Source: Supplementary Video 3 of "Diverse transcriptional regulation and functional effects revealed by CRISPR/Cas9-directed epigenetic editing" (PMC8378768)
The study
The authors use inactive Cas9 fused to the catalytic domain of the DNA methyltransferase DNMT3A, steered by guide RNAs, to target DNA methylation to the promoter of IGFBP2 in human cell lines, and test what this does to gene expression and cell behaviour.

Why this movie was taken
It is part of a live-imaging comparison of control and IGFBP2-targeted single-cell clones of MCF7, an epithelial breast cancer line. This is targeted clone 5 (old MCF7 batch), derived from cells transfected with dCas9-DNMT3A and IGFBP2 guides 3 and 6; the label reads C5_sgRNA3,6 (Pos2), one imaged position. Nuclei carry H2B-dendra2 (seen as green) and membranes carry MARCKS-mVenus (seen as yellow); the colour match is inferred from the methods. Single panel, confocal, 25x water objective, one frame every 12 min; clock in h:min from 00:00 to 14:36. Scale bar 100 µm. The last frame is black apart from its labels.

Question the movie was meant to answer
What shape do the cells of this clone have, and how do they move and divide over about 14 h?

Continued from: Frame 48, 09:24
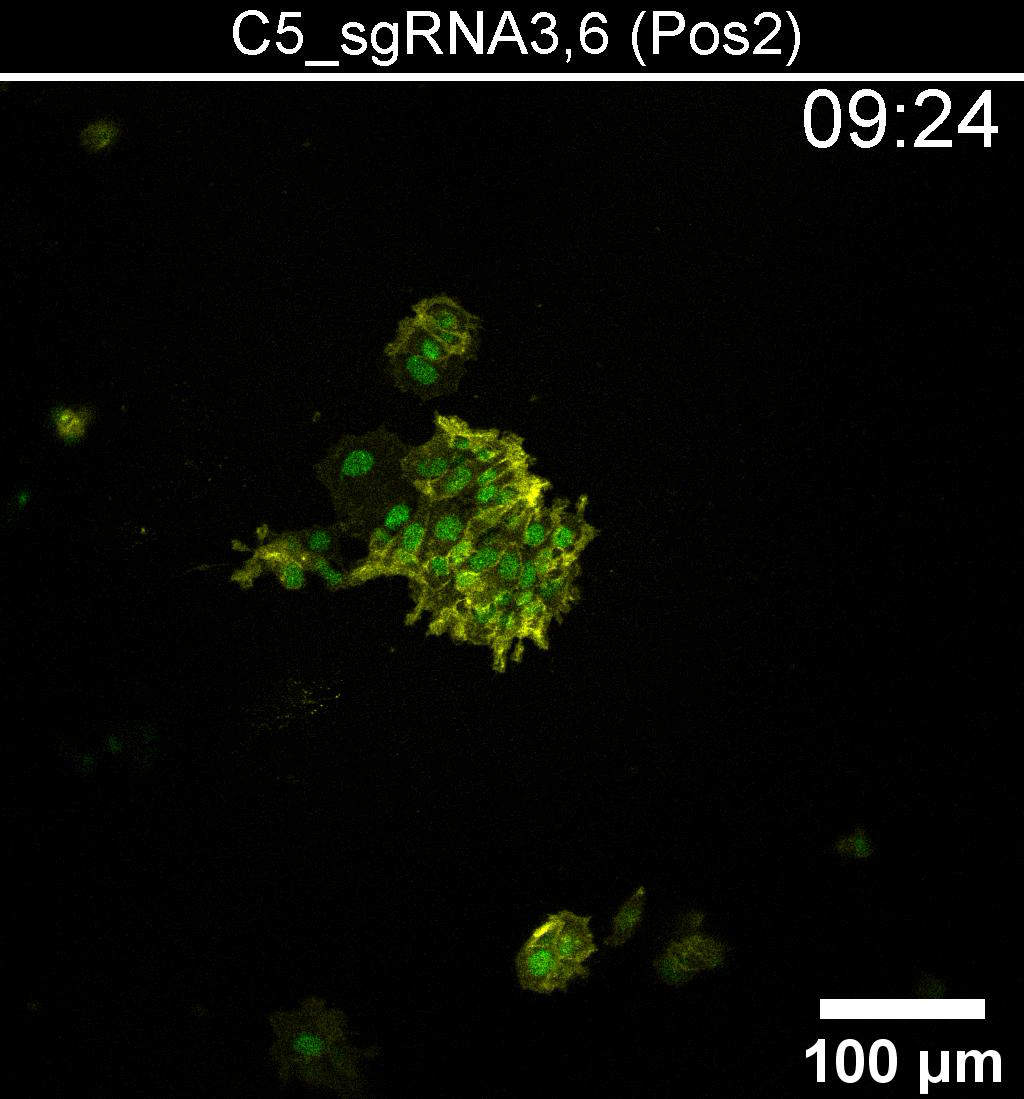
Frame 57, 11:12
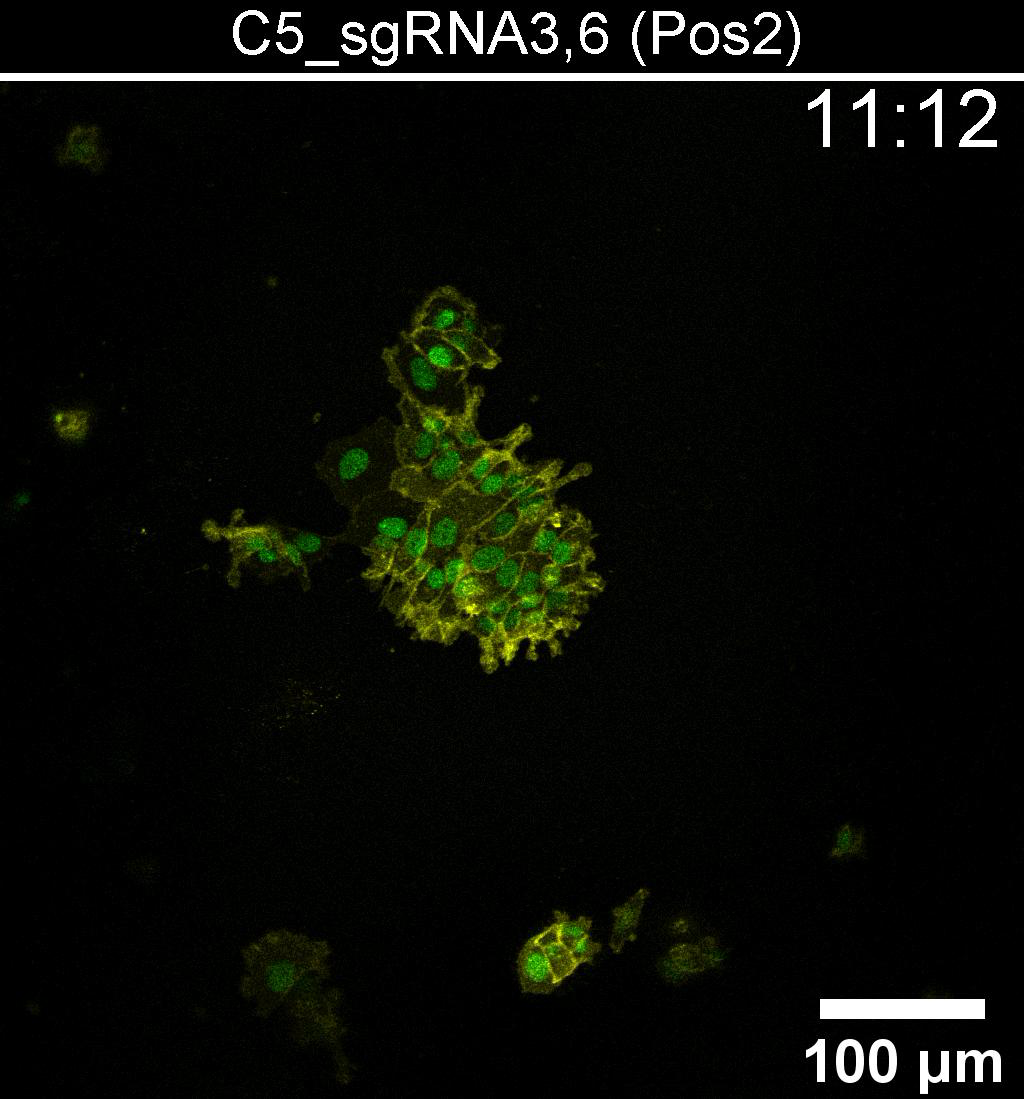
The island exchanges one neighbour for another. The contact that seemed to form at 09:24 does not hold: the rim cell's arm draws back by about 8 µm at 09:36, touches the group again at 09:48, and by 10:12 a gap of over 20 µm separates them, so no strong junction had matured. The small group then creeps outward and re-extends its arm by 11:12, with at most a faint membrane link to the large flat cell.

The neighbouring cluster, by contrast, comes together with the island. Processes from both sides close the gap between 10:00 and 10:36, and by 11:12 they meet across a broader front of about 40 µm. Nearby island nuclei shift roughly 10 to 15 µm toward a nearly stationary cluster, so the island's cells probably do most of the spreading. E-cadherin may be stabilizing this contact, but its persistence is untested.

The solitary cell in the lower field moves about 45 µm behind a broad front, drawing a narrowing tail, which favours polarized crawling over drift. Interior borders sharpen in separate clusters too, so focus probably contributes. I see no clear mitosis.

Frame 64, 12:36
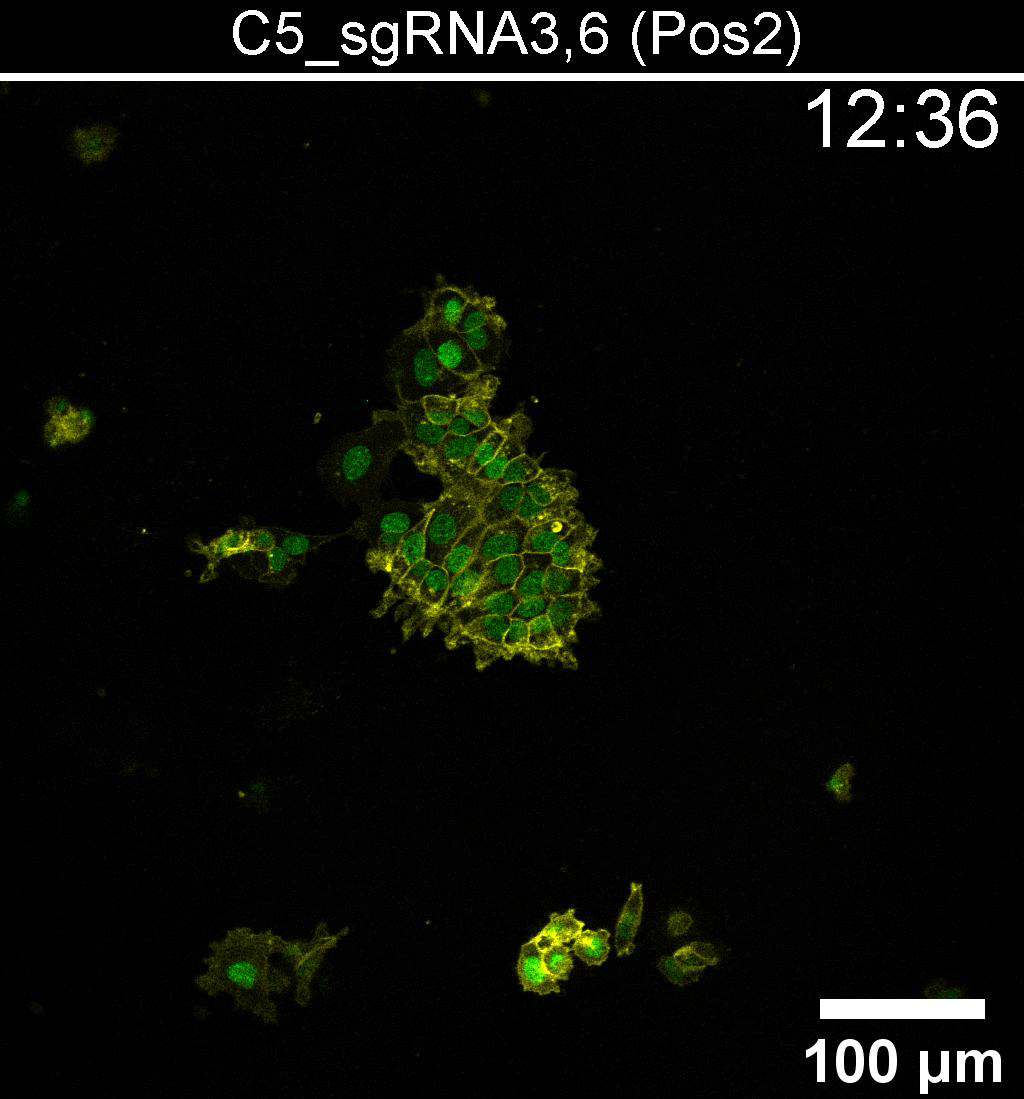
The island is tightening while its junctions with neighbours are tested. Rim cells beside the large flat cell pull in their sheet, opening a small breach by 12:00 that is a hole 25 to 30 µm across by 12:36, with thin membrane still bridging its ends. Actomyosin contraction probably tears or peels the weakest contact, while better-anchored borders hold.

The contact with the neighbouring cluster persists, though unsteadily: it thins to the flat-cell side by 12:00–12:12, then island lobes re-cover the opposite side by 12:36. That survival contrasts with the small group's brief contact, and would fit stronger E-cadherin adhesion. The small group throws out an arm about 30 µm long by 12:00 and withdraws it by 12:12; a fine strand still links it to the flat cells.

In the lower field, one cell pushes out of a compact cluster and touches a spindle-shaped neighbour from 11:36 to 12:12, then rounds up by 12:24–12:36 with at most a narrow link to its cluster, so small clusters also loosen at their edges. The "tail" I assigned to the crawling cell now resembles a separate elongated neighbour, which weakens my case for polarized crawling. Long rim arms give way to shorter ones, and interior borders sharpen, though focus contributes. I see no clear mitosis.

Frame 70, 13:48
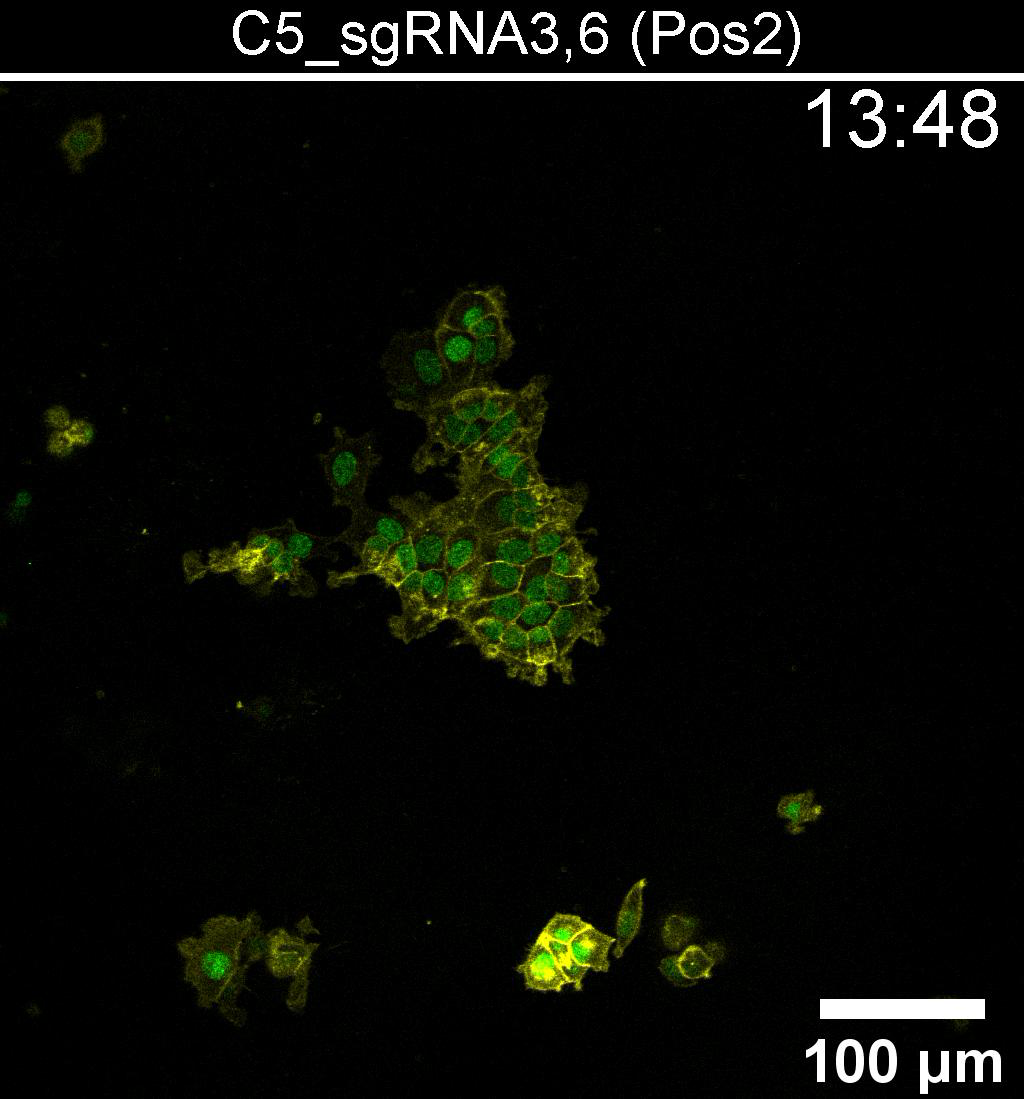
The large flat cell loses its hold on one side of the island and contracts. The breach at 12:36 widens unevenly; by 13:12 only a thin strand seems to join this cell to the island's narrow end, and by 13:24 the hole has become an open bay. Its broad sheet then shrinks around the nucleus, leaving a stalk to the main mass. The narrow end's nuclei shift about 20 µm the other way, so opposing tension probably peeled their junction, with actomyosin contracting the freed edge.

The neighbouring cluster stays attached but changes the cells that do it. By 12:48 the island's lobes have drawn back from the cluster's brighter cells, while the cluster's own dim, flat cell still meets the island along a front of roughly 25 to 35 µm, continuously through 13:48. A contact that outlasts this tension supports a real junction more than simple overlap, without proving E-cadherin holds it.

The small group lengthens its arm by 13:36, then shortens it, and the island's rim cell reaches toward it. Its outermost nuclei drop out of view, so any bunching toward the island is uncertain. In the lower field, the cell that had pushed out is back against its cluster by 13:00. I see no clear mitosis; a rounded cell there lacks visibly condensed chromatin.

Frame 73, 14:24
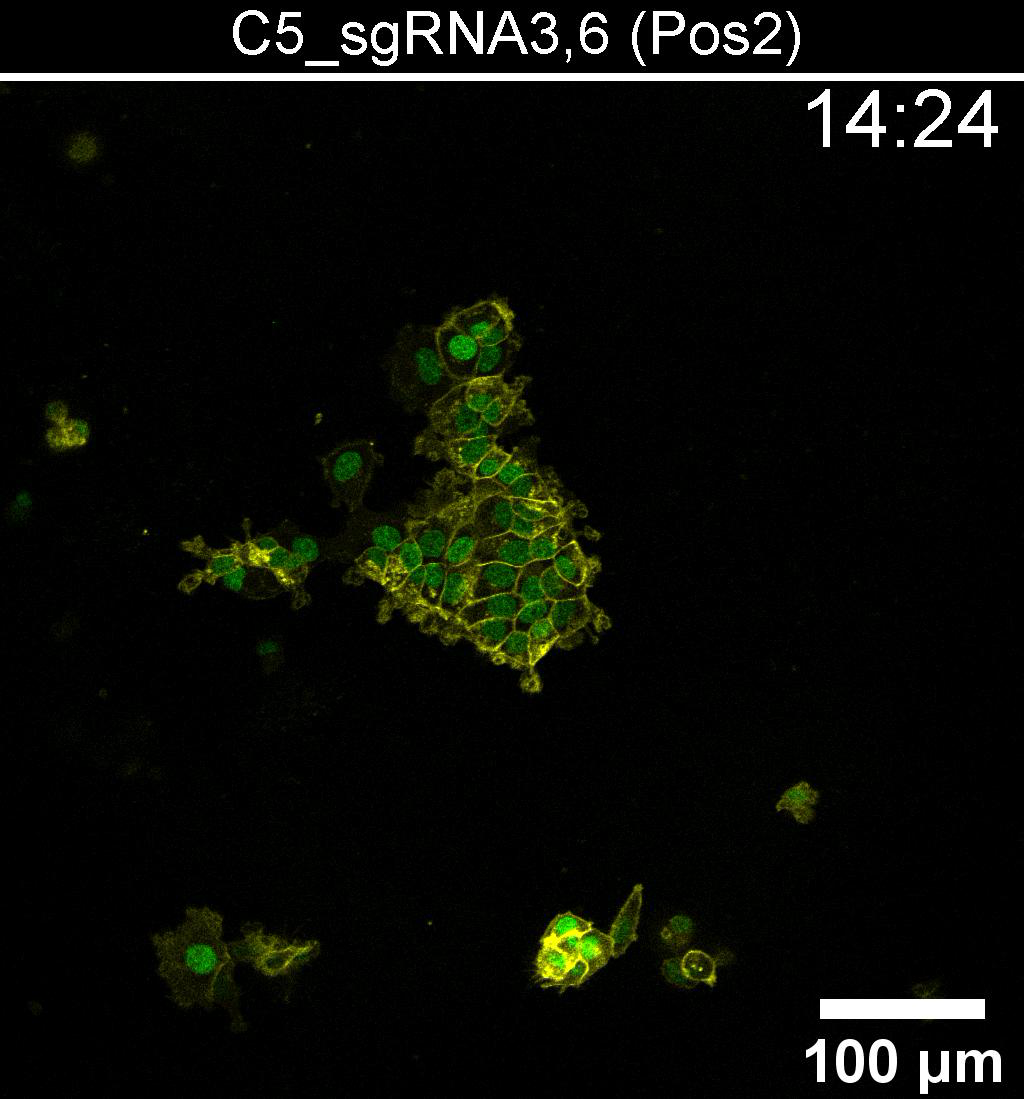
The island's narrow end strengthens its hold on the neighbouring cluster. Its leading nuclei advance about 8 µm while the cluster's nuclei barely shift. By 14:12 the island's bright borders again meet the cluster's brighter cells, adding to the contact already held through its dim, flat cell. Behind them the neck thins, its cells lining up almost in single file; pull from the reaching end, with retraction of the neck's sheets, probably stretches it. A junction that holds while the neck narrows is probably carrying load.

The small group's arm thins into a long, hooked process at 14:00 and is gone by 14:12, when two nuclei appear some 20 µm farther outward. The cell bodies may have been drawn toward a gripping tip, although nuclei entering focus could look the same. The island's spike toward this group is withdrawn, but faint, thin membrane still joins the group to the large flat cell, so it is not fully separate.

A solitary cell elongates by 14:00 and shortens again by 14:24 with little net travel, so shape change alone does not ensure migration. I see no clear mitosis.

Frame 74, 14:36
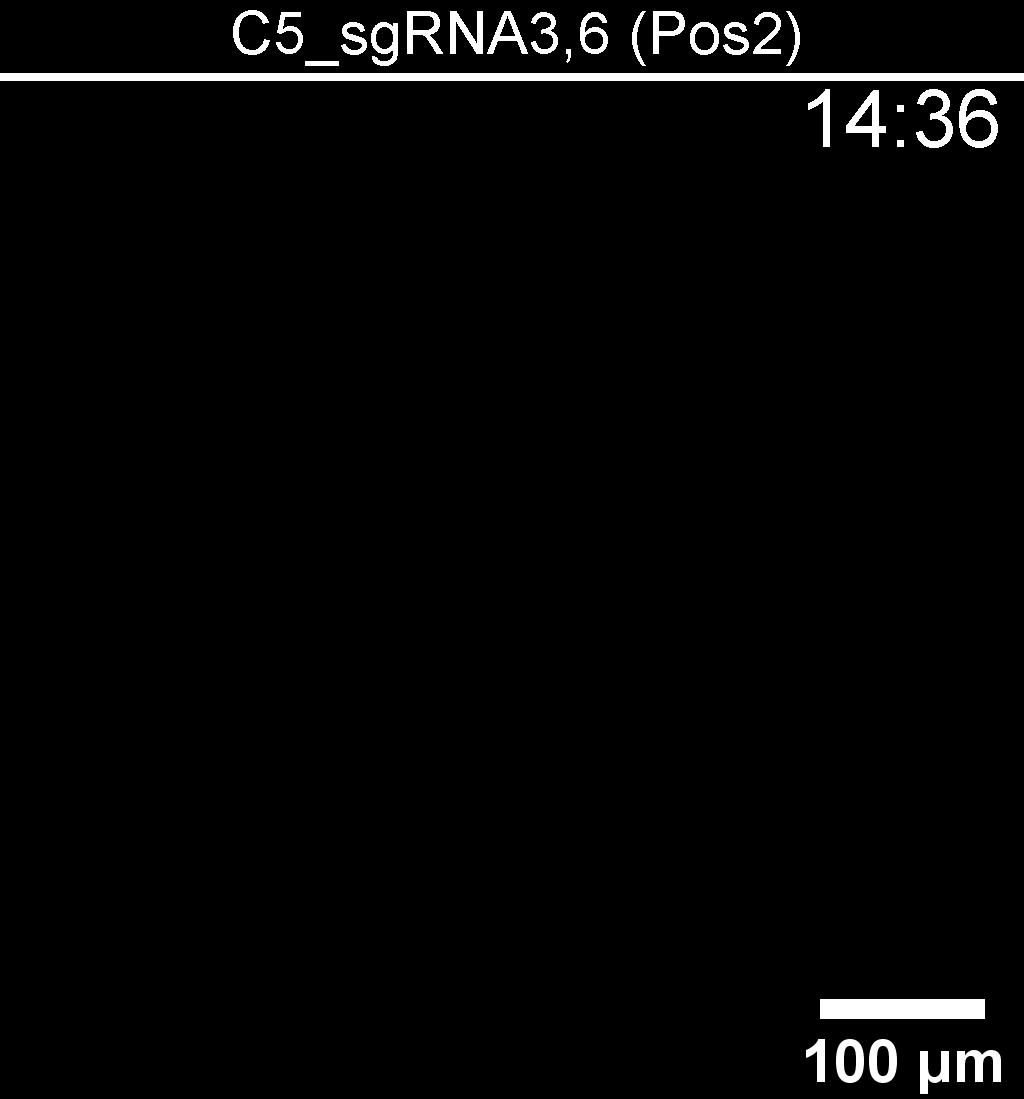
The cells' state at 14:36 is unknown: both chromatin and membrane signals vanish from every cell at once, which means the recording has ended, not that the cells died or detached. Whether the island's contact with the neighbouring cluster holds further therefore stays untested.

Up to 14:24, this clone keeps an epithelial core of tightly packed, polygonal cells, while its rim cells repeatedly extend and withdraw lobed sheets and arms. That edge activity moves the island little. Probably, tip adhesions are short-lived and junctions share the load, so actomyosin tension reshapes the island and peels its weakest contacts; some solitary cells travel farther. Two probable mitotic figures, at 00:00 and 02:00, hint at division, though neither can be followed to settled daughters. Few clear mitoses over 14 h could mean slow cycling, but one focal plane, few cells and 12-min sampling could miss some. Linking any of this to IGFBP2 methylation needs the control clones and expression data.

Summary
These MCF7 cells behave as a cohesive epithelium with a restless edge. Interior cells stay packed and polygonal, while rim cells extend and withdraw lobed sheets and long arms. At 00:00 many arms fringe one side of the island; some retract abruptly by 01:00, while others keep their tips in place as their stalks thin (04:00). Probably, actin pushes the edge out, adhesions briefly hold it and actomyosin pulls back, with cell-cell junctions restraining net travel.

The resulting tension reshapes the island. A small group begins to separate at 04:24–05:24, touches the island briefly at 09:24 and 09:48, and is over 20 µm away by 10:12, though a faint strand to the large flat cell is visible through much of the movie. The island meets a neighbouring cluster at 10:12–10:36 and stays in contact to 14:24. Between 12:48 and 14:00 that contact runs mainly through the cluster's dim, flat cell, and the brighter cells meet again by 14:12. A hole beside the large flat cell (12:36) opens into a bay by 13:24, and that cell then contracts. Rim arms are mostly shorter by 12:36. Focus changes may explain some differences in border sharpness. The black 14:36 frame carries no biology.

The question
The movie answers this partly. Shape is clear: interior cells are compact and polygonal (00:00, 12:36), rim cells are lobed or long-armed (00:00, 04:00), and a few are large and flat. Movement is fairly clear: the island stays in place but rearranges, whereas some solitary cells travel about 35–45 µm over roughly two hours. One flat solitary cell keeps going for about 100 µm between 08:12 and 14:12, which favours crawling; drift is not excluded for the dimmest cells.

Division is only glimpsed. A probable plate at 00:00 gives two condensed masses at 00:12, and a rounded cell holds a second compact chromatin bar at 02:00, but neither can be followed to settled daughters. The neighbouring cluster shows about four nuclei at both 00:00 and 12:36. One focal plane and few cells prevent a rate estimate.

Nothing here can be attributed to IGFBP2. In the companion movies the control clone's island opens a gap yet holds together, while targeted clones 2 and 10 break into separate groups by 12:00–14:00. Clone 5 is the most cohesive of these three targeted clones, but each movie shows only one position.

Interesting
First, paddle-tipped arms keep their tips while their stalks thin to barely visible tethers (04:00–05:24, 07:24–08:48). Tips may be adhesion sites that bear load without moving the cell body. I am fairly sure of the behaviour, not the mechanism. Paxillin imaging, traction-force microscopy and mild myosin inhibition would test it.

Second, new contacts between groups have opposite fates: the small group's contact fails within about 45 minutes (09:24–10:12), while the neighbouring cluster's lasts over four hours (10:12–14:24), even as the neck behind it narrows. Junction maturation may depend on how wide the front is and how hard each side pulls. I am moderately sure, since overlap can mimic contact. Live E-cadherin and α-catenin imaging with z-stacks, in this clone and controls, would test it.

Third, the large flat cell keeps a big nucleus and dim membrane beside compact neighbours. It could be polyploid, senescent or simply more spread, showing heterogeneity within a clone; I am sure of the difference but not its cause. DNA content, senescence staining and IGFBP2 measurement in single cells would separate these.

